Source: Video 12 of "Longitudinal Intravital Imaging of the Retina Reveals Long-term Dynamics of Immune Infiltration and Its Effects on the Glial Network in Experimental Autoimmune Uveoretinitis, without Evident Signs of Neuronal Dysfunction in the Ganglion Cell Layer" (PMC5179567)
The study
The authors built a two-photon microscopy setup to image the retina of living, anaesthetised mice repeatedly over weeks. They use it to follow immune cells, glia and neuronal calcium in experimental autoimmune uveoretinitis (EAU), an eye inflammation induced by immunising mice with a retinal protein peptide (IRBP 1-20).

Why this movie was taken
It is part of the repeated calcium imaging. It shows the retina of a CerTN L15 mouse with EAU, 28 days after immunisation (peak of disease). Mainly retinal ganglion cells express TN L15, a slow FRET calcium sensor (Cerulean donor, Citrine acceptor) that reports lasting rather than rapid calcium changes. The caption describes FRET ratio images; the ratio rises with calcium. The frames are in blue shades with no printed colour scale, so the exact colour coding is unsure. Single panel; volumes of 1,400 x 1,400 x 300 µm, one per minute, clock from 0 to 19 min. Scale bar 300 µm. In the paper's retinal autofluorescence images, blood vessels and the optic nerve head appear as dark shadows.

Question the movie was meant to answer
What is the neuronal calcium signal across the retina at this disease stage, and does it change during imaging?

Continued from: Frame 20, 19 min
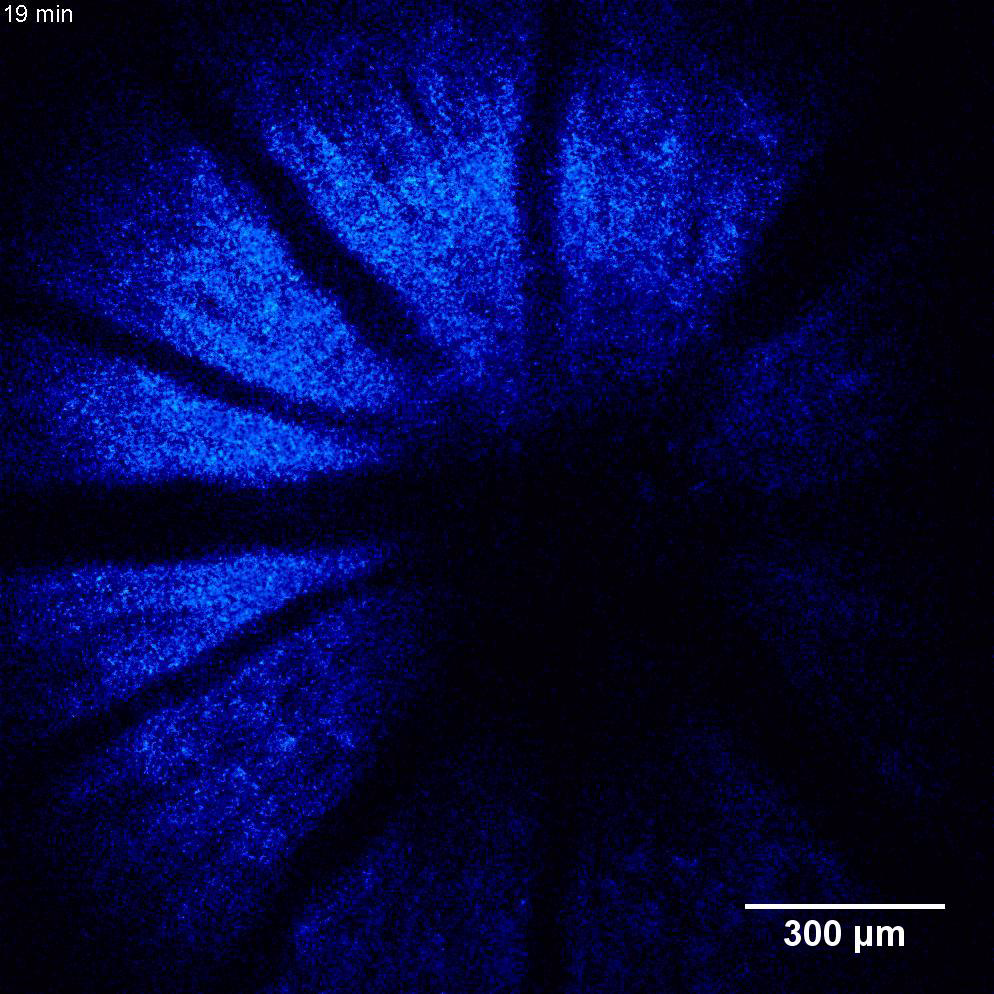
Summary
Retinal ganglion cells keep resting calcium low by pumping and storing what enters; TN L15 reports lasting shifts in that balance. In inflamed brain stem, immune contact raises neuronal calcium above 1 µM, a level tied to partly reversible dysfunction [PMC3629055].

At 0 min the reporting cells fill wedges between dark vessel spokes around the nerve head, with fine mottle, no standout hot spots and one dim side. The four best-imaged wedges keep this pattern and about 85-95% of their signal to 19 min, without a wave or progressive rise.

The wedge bordering the dim side weakens from the first minutes, to about 70% at 6 min, 40% at 12 min and 20% at 19 min. The wedge across one vessel from it follows more slowly and ends just under half; the opposite bordering wedge loses about a quarter. Meanwhile vessels and neurons drift steadily together by about 70 µm toward the dim side, and the far margins of the bright wedges brighten slightly as they move inward. Fading that grades across vessels, with vessel borders intact, favours an optical cause such as eye tilt or focus drift over silencing or death.

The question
The movie answers this partly. In the best-imaged wedges, ganglion cell calcium is fairly uniform and steady at peak disease: frames 0, 6, 12, 15 and 19 min show no persistent hot spot or spreading overload. This argues against widespread calcium dysregulation developing within these 19 minutes, but not against brief transients, small single-cell rises or slower disease effects.

The displayed signal does change in the wedges beside the dim side (compare 0, 6, 12 and 19 min). It falls rather than rises, probably for optical reasons. The study's healthy recording drifts even further and also fades deeply in some regions while brightening in others, so such change does not require disease. In the day-21 recording, whose matching vessels suggest the same eye, the dim side was bright; the difference a week later could be optical or real loss. Without a calibrated scale or separate donor and acceptor images, the absolute level cannot be judged.

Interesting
1. The fading is regional and grows from one wedge into the next. Reduced firing or a perfusion change could lower calcium, but TN L15 is half-saturated near 1.2 µM [PMC3494685], so resting neurons sit near its floor and a fivefold fall is hard to explain that way. Changing light collection is likelier (moderate confidence). Separate Cerulean and Citrine traces would help: above background, optical loss should dim both, whereas falling calcium should move them oppositely. Refocusing should reverse an optical loss.

2. The broadest vessel spoke appears to widen after about 8 min, from about 80 to 110 µm near the disc but only about 10% farther out. Vasodilation, perivascular swelling or a deeper, blurrier shadow could explain this (low confidence; its borders fade at the same time). A plasma dye with depth-resolved diameter measurements, plus labelled leukocytes, would distinguish them.

3. Patches about 20-35 µm across outlast the mottle around them in the second fading wedge; the strongest keeps nearly its starting signal to 17 min. They could be ganglion cell clusters still near focus, autofluorescent immune cells, or neurons retaining higher calcium than their neighbours (low confidence). Higher-resolution stacks, spectral separation and imaging the same cells on later days, followed by RBPMS and Iba1 staining, would identify them and test their survival.

